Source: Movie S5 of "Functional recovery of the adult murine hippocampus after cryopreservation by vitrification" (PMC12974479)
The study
The authors load acute 350 µm horizontal brain slices containing the hippocampus, from adult C57BL/6J mice, with a cryoprotectant mixture called V3 (dimethyl sulfoxide, ethylene glycol, formamide, polyvinylpyrrolidone). They cool the slices to liquid nitrogen temperature, rewarm them, and test structure and function.

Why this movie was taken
It is one of a series in which slices loaded with different V3 concentrations (45 to 65% w/v) are watched during rewarming. Here the final loading step was 55% w/v V3 and rewarming was slow. The slice lies on a polyester mesh and was covered with isopentane at about -160 °C. Stereomicroscopy, lit from behind, no stain or fluorescent marker. The authors read ice by eye: transparent tissue is taken as glassy (vitreous), dull or opaque tissue as crystallized. Single view; mesh size 74 µm gives scale. No clock or temperature is printed, and the frame interval is not stated; many frames are repeats.

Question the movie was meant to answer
At this V3 concentration, is there visible ice in the slice after cooling, and does its appearance change during slow rewarming, when and where?

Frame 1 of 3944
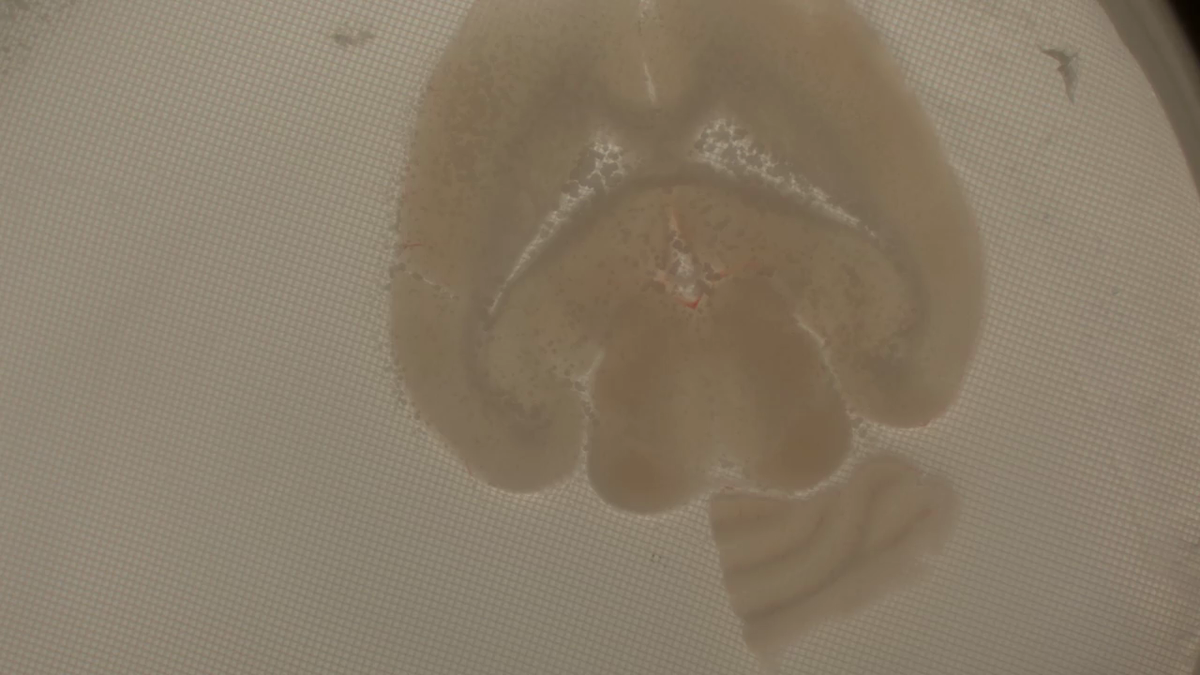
The system is an adult mouse forebrain and midbrain slice, loaded with 55% V3 and already cooled; whether the isopentane cover is on yet cannot be told. Neocortex flanks the two curved hippocampi, with thalamus between them around the third-ventricle gap. Darker myelinated tracts (callosum, its lateral extensions and the fimbria-fornix arch) border the lateral ventricles, and the midbrain sits at the posterior midline beside a detached piece of cerebellum with banded folia. In life, neurons, glia and synapses depend on intact membranes and a water-filled cytoplasm and extracellular space. Metabolism and diffusion should now be essentially arrested. V3's solutes replace part of the water and hinder ice nucleation, so the rest can solidify as a glass. The risk comes on slow rewarming: above the glass transition molecules regain mobility, and nuclei formed during cooling can grow into ice (devitrification) before they melt.

Most tissue is translucent, with no broad opaque zone, so it is probably mainly glassy, but not ice-free. Rounded dark spots pack the ventricles, leaving only a bright network between them, and finer ones pepper the thalamus, hippocampi, one lateral cortex and the cut edges. In other vitrified solutions ice first shows as round spherulites [PMC12474906], so these are probably crystals formed during cooling, though droplets are not excluded. The darker tracts follow anatomy, as do two smooth, paired posterolateral midbrain patches, so myelin or dense tissue explains them better than ice. Translucency does not show that cells are viable.

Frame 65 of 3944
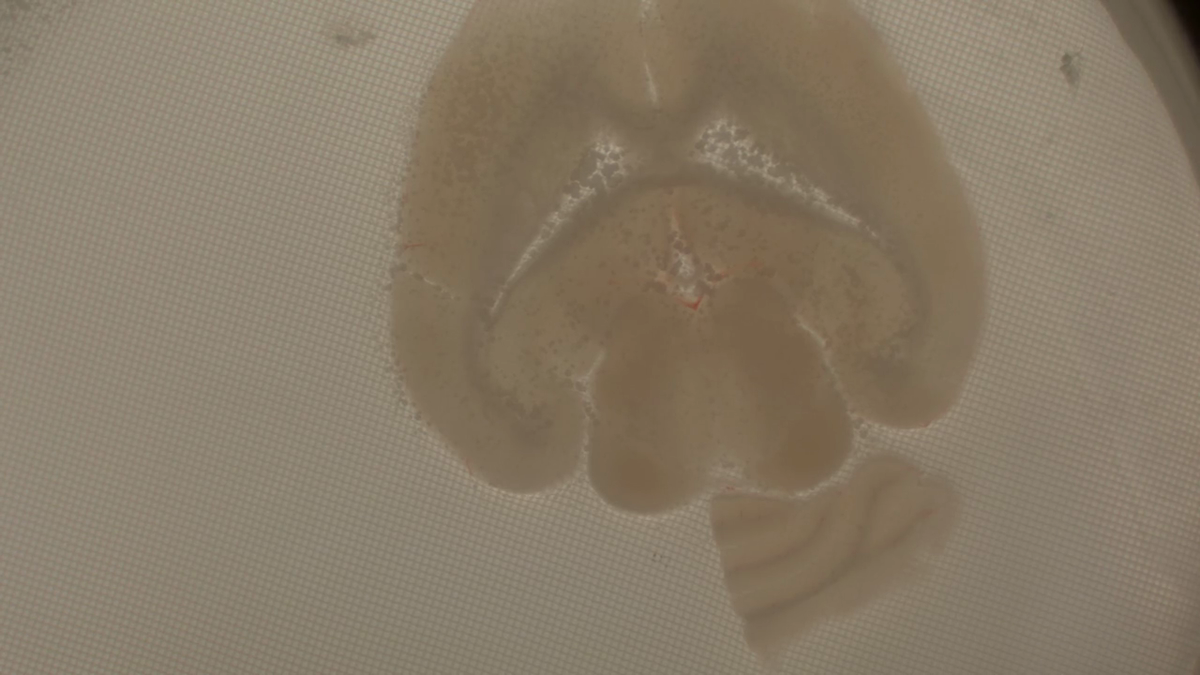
The slice did not visibly change over this interval. Cortex, hippocampi, midbrain and the cerebellar piece keep the same translucency, the myelinated tracts stay equally distinct, and no opaque patch appears or spreads from the ventricles, cut edges or tracts. The drifting shade lies over bare mesh as well as tissue, so it probably comes from the bath or lighting rather than from ice.

This stability fits a solution still too cold and viscous for water molecules to rearrange into growing crystals, although without a temperature readout, and with repeated frames, the tissue may simply have warmed very little so far. It therefore does not yet test whether 55% V3 prevents devitrification. The speckles in the lateral cortex neither enlarge nor merge, which argues against active crystal growth there but still allows small, dormant crystals, fixed surface droplets or uneven loading.

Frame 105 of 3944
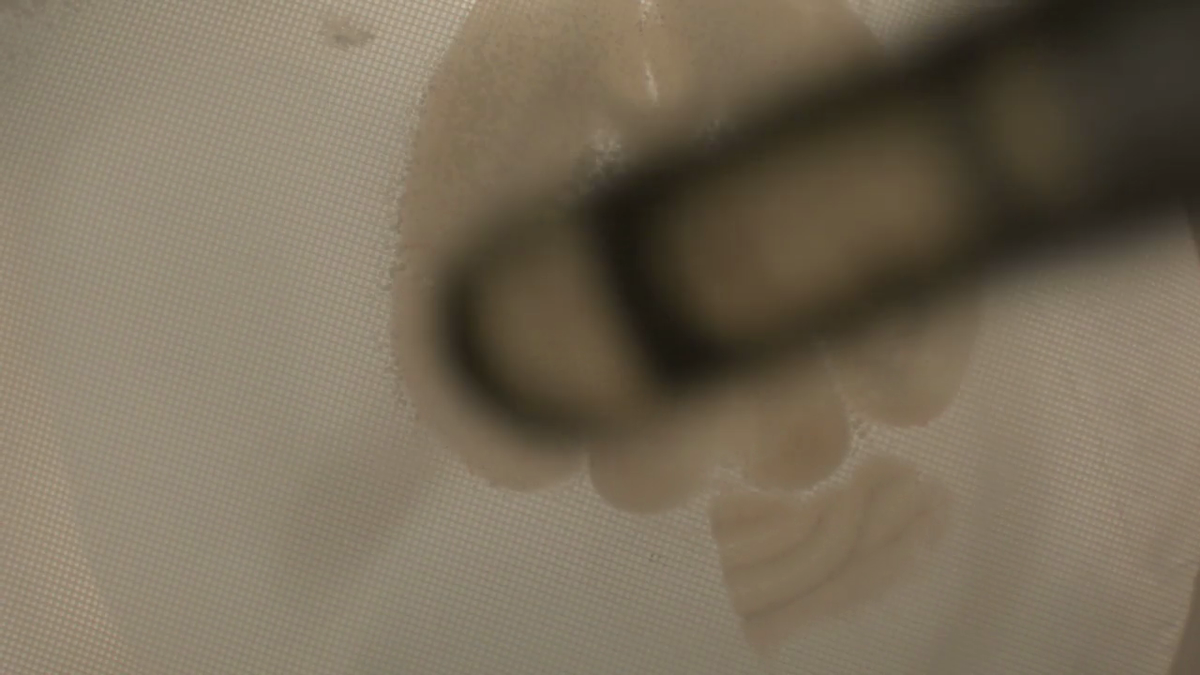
The slice is having its surroundings changed rather than visibly changing state. A pipette makes several passes over it and appears to deliver liquid, with a rounded pool briefly at the midline between the thalamus and midbrain, and a fluid front later spreading over the mesh. This is probably cold isopentane, either the first cover or a top-up, so the earlier stability may say little about rewarming.

Isopentane barely mixes with aqueous V3, so it should exchange heat with the tissue and shield it from frost without washing much cryoprotectant from cells and extracellular space. The exposed cortex, posterior midbrain and cerebellar folia keep their outlines and translucency, with no spreading opacity, so no visible new ice follows contact there. The hippocampi and tracts are largely hidden at the end and cannot be judged. The fainter lateral cortical speckling cannot be read as melting, because surface wetting and blur would also soften it.

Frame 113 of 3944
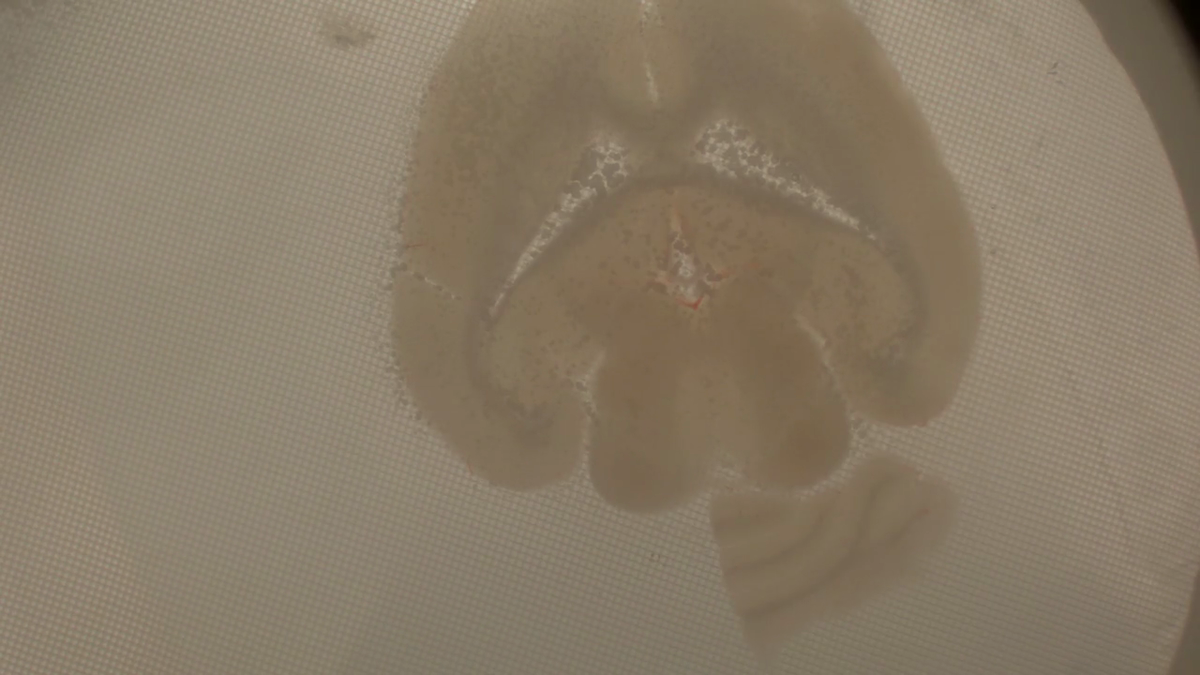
The slice has come through the liquid addition without visible bulk crystallization. With the pipette withdrawn, the hippocampi and tracts that were hidden can be judged again, and both hippocampi remain translucent inside their darker tract borders. Cortex, midbrain and cerebellar folia also keep their contrast. If the liquid was cold isopentane, the V3-loaded cytoplasm and extracellular space probably stayed too viscous for ice to spread visibly. The short interval and unknown temperature mean this is still a starting state, not a test of slow rewarming.

The lateral cortical speckling is distinct again, so its earlier fading was blur from the liquid and pipette, not melting. The dark spots in the hippocampi, thalamus and ventricles return in the same arrangement as in the first frame. They are therefore not new ice, and because the liquid neither moved nor rinsed them away, loose surface droplets are unlikely. Small crystals fixed in the tissue and in the residual ventricular solution since cooling explain them best. Whether they enlarge or merge on warming will be more telling.

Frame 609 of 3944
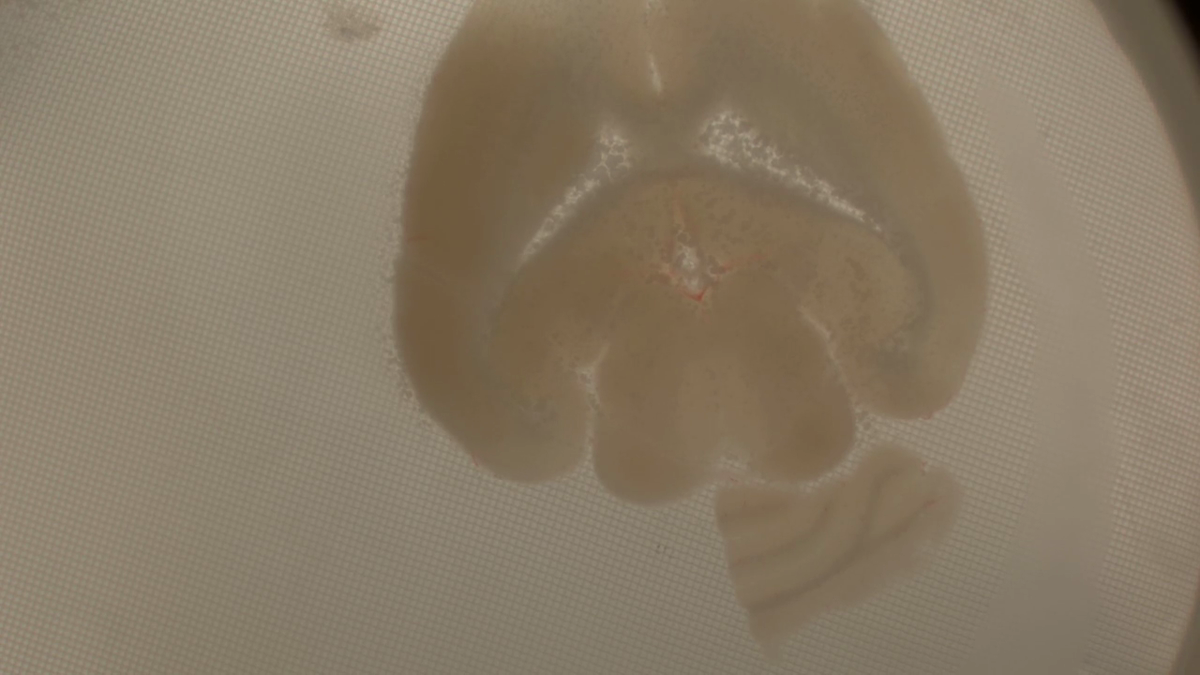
The slice has begun to change state, most likely by devitrifying: as it warms, water in the V3-loaded tissue regains mobility and crystals grow large enough to scatter transmitted light. After a long steady stretch, the lateral cortex of one hemisphere starts to darken along its outer edge at about frame 470. The dull zone then spreads medially toward the ventricle and, from about frame 560 to 580, into the adjoining hippocampus. Transmission through that cortex falls from nearly 0.9 to about 0.7 of bare mesh, while the mesh itself does not darken, which argues against a lighting change. The opposite cortex and hippocampus remain translucent, so that side probably warms later or is better loaded.

The lateral myelinated tract, previously darker than cortex, now looks paler than the cortex beside it. White matter holds less water, so it may form less ice or form it later, but this is a guess. The cortical speckles stop standing out as the tissue around them reaches the same dullness, as expected if ice now fills the space between them, while the spots outside the dull zone neither grow nor merge. Darkening also covers cortex without obvious speckles, so their role as ice seeds is unproven.

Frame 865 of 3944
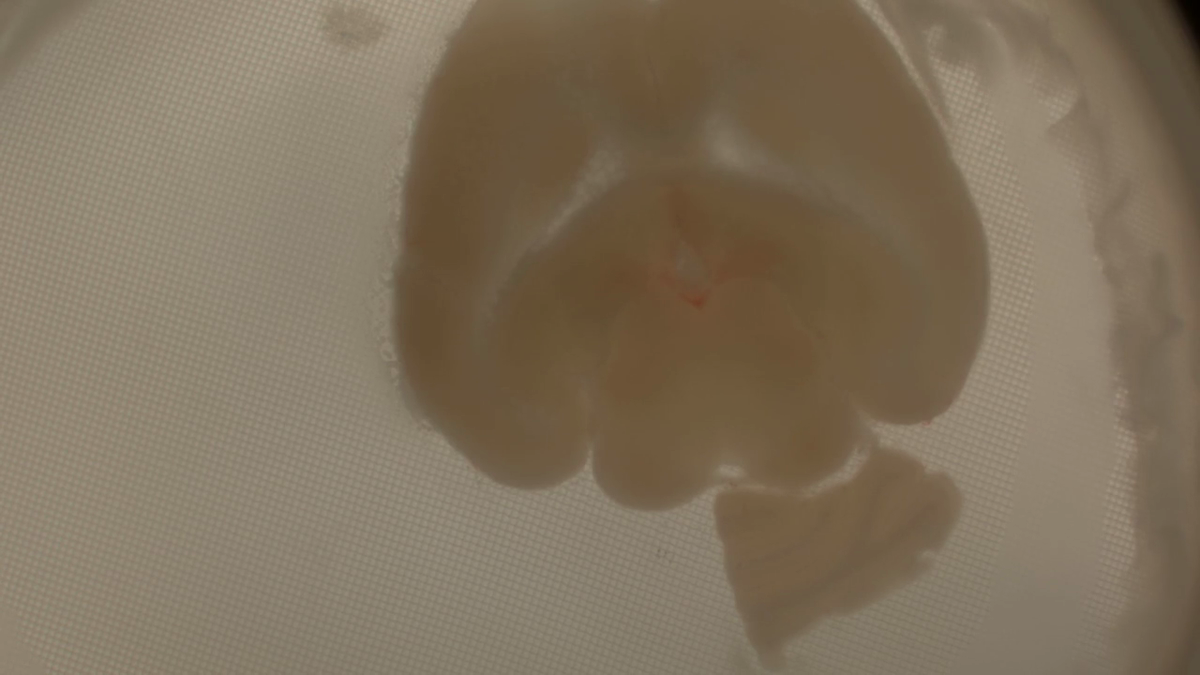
Devitrification has probably now spread through the whole slice. The thalamus, midbrain and both hippocampi dull first, followed by the cortex that had stayed translucent and the cerebellar piece, whose folia are still clearly banded while the midbrain is already dark. Dulling thus sweeps from the first hemisphere to the other. Most of this happens in the first half of the interval; the tissue then deepens more slowly, as expected if existing crystals keep growing. Bare mesh beside the slice stays bright, so dimmer light is not the cause. The late hemisphere was therefore delayed rather than protected, which suggests uneven warming, although a modest loading difference remains possible.

The tracts of the first hemisphere and the fimbria-fornix arch now look clearly paler than grey matter. On the late side the lateral tract is slightly paler than hippocampus but only level with cortex. This supports less or finer ice in lipid-rich, water-poor white matter, but does not prove it. The spots in the ventricles and hippocampi vanish as dulling reaches each of them, first on the early side and then on the other, so the residual solution between them probably crystallizes too. The ragged material at the dish rim is outside tissue, perhaps frost. Ice could damage membranes and synapses, but cell injury is not visible here.

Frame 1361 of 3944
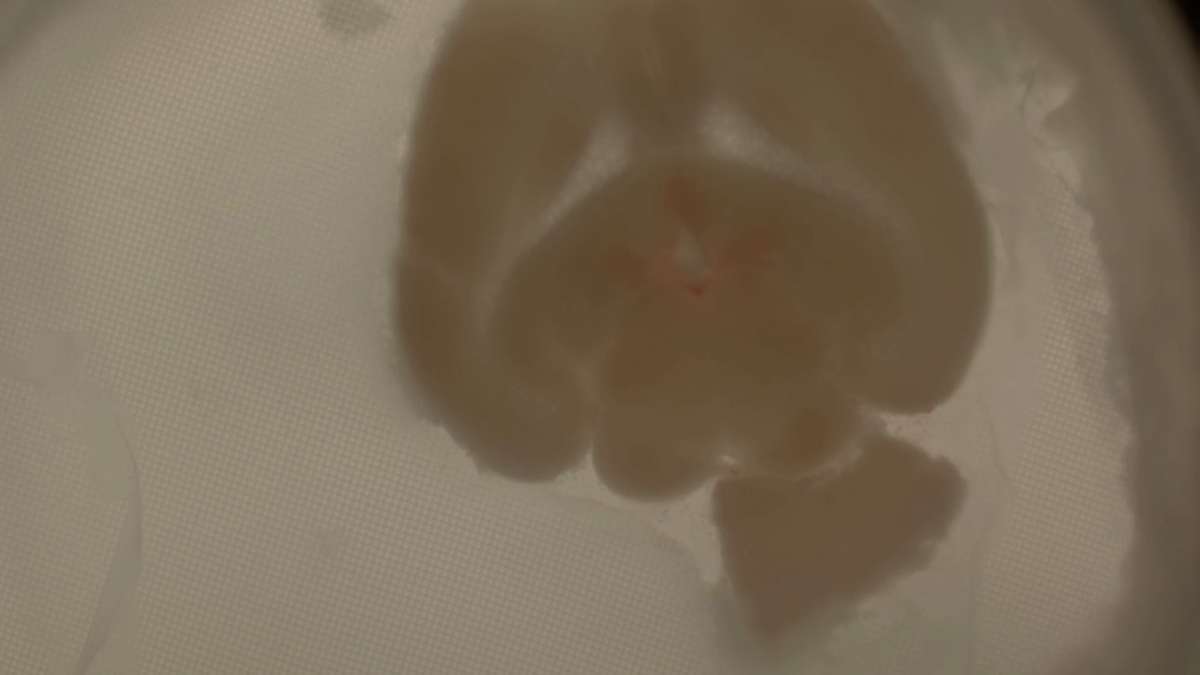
The slice remains in its dull, probably crystallized state, and the change is now slow deepening. The cerebellar piece catches up most clearly: its folia, still banded at the start, fade gradually until layers and white matter merge into one dark field. Hippocampi and midbrain also darken somewhat. This fits more ice, or coarsening of existing crystals as warming lets water move through the concentrated V3 between them, though transmitted light cannot separate the two. No region clears, so there is no sign of melting.

The ventricular margins and adjoining tracts stay paler than grey matter, so the contrast reversal persists. The lateral cortical slit is faintly visible again, which favours earlier masking or wetting over loss of the structure.

Outside the tissue, haze hides the mesh beside one cortex, and thin curved fronts appear elsewhere. Receding isopentane, frost or freezing residual V3 could each explain this. Overlying film might therefore add slightly to the tissue's dullness and softened edges, but the darkening is far stronger over tissue than mesh.

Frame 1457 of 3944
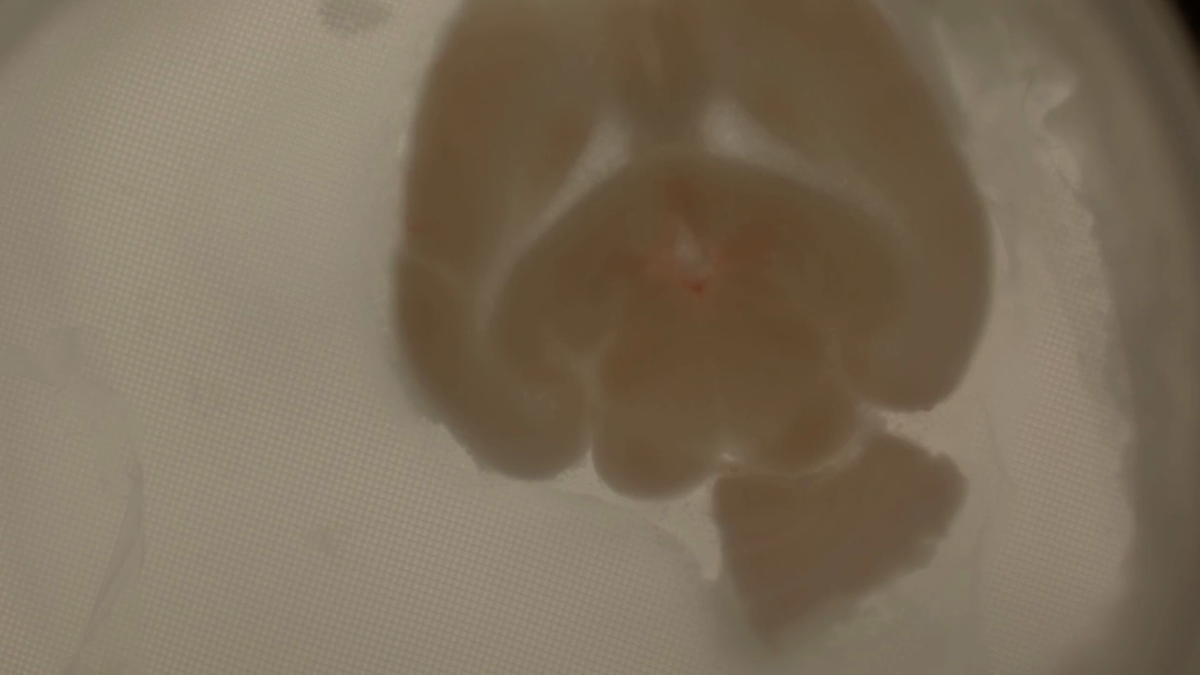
The slice is still dull throughout and probably crystallized, but the deepening has levelled off and a little internal contrast is returning. The midbrain's midline and paired lobes separate more clearly, the pale tract bordering one hippocampus sharpens, the lateral cortical slit is easier to follow, and faint streaks reappear in the cerebellar piece. These changes are gradual, and cortex and hippocampus do not regain their early translucency.

Ice in the tissue may have begun to soften or coarsen as it warms, letting anatomical differences show through again. A simpler alternative is that surface frost is becoming wet and scattering less. The ventricles favour some surface or fluid contribution, because these tissue-free gaps also lose their grainy texture and become smoother. Meanwhile, the mesh beside one cortex becomes more veiled, so films outside the tissue are still changing. Melting is therefore not established; broad clearing of grey matter would be stronger evidence.

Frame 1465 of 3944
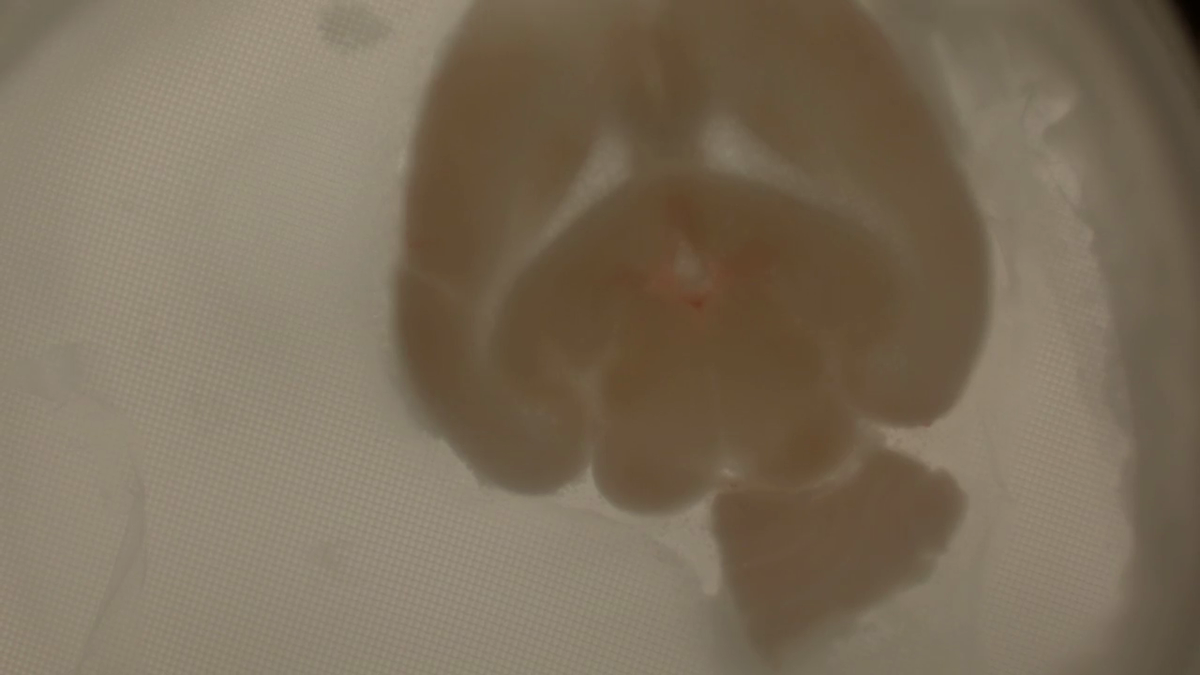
The slice does not visibly change state in this short interval. Cortex, hippocampi, midbrain and cerebellar piece all stay dull, with no patch clearing back to translucency, so whatever ice scatters light in the grey matter has not melted to a visible extent.

The slice and cerebellar piece shift together, and marks on the mesh and dish move in much the same direction. The dish or camera was therefore probably nudged, rather than the tissue contracting or swelling as its ice changed. The spacing between hippocampi, ventricles and midbrain lobes is also preserved.

The midbrain's midline seam is slightly easier to see, while small pale flecks in the posterior cortex soften. Both changes are slight and coincide with the shift, so altered focus or surface liquid explains them as well as thawing would. They add little support for the melting I considered earlier, and tissue-wide clearing remains the better test.

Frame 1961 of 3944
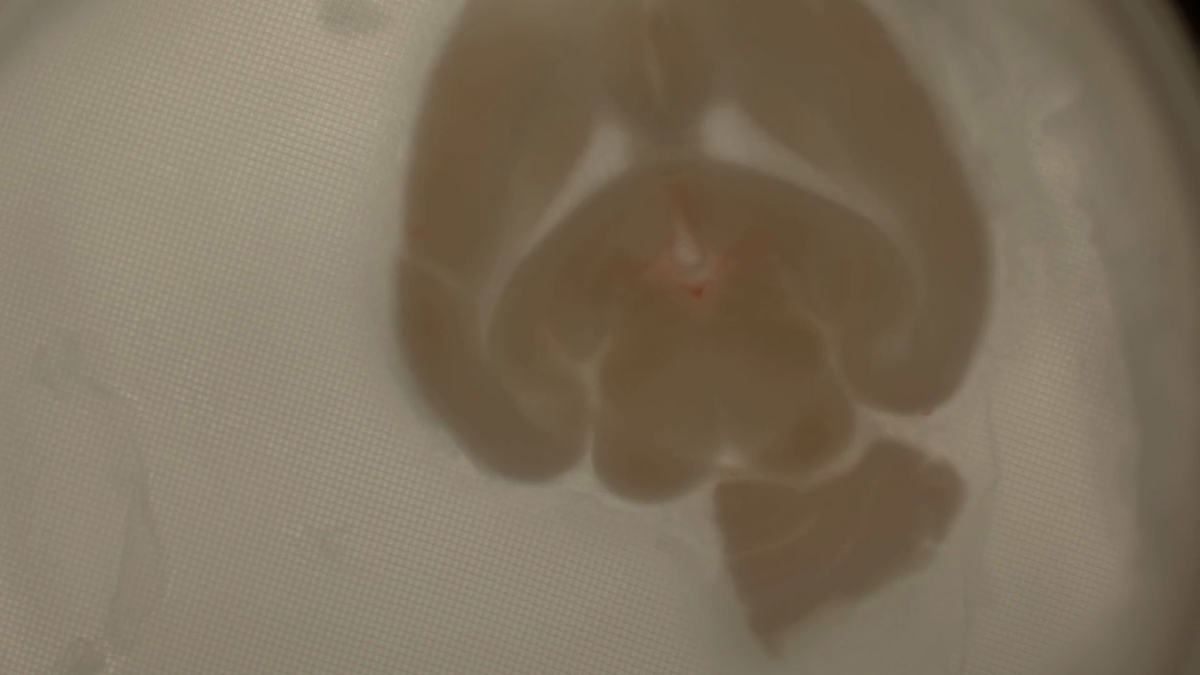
The slice is still dull and probably full of ice, but it has passed its darkest point and is beginning to pale, most likely because the first crystals are dissolving back into the V3 between them. From about frame 1600 the grey matter brightens slowly, and by the end it has regained about a fifth of the light it lost. The hemisphere that dulled first leads, while the opposite lateral cortex and the cerebellar piece have recovered less than a tenth. This fits the same side being ahead in warming.

The pale margins between the hippocampi, midbrain and cortex sharpen, and thin pale streaks, likely folial white matter, become distinct in the cerebellar piece. The tracts remain paler than grey matter, the reverse of the starting state, although the fimbria-fornix arch is losing that difference. Some sharpening comes from outside the tissue: the mesh grid also becomes crisper and the veil beside the cerebellar piece recedes, as expected if surface frost or film is thinning. That film could add to the paling, but mesh near the slice hardly brightens overall, so tissue change is likelier to dominate. Neither cortex nor hippocampus regains its translucency, so most of the visible ice persists.

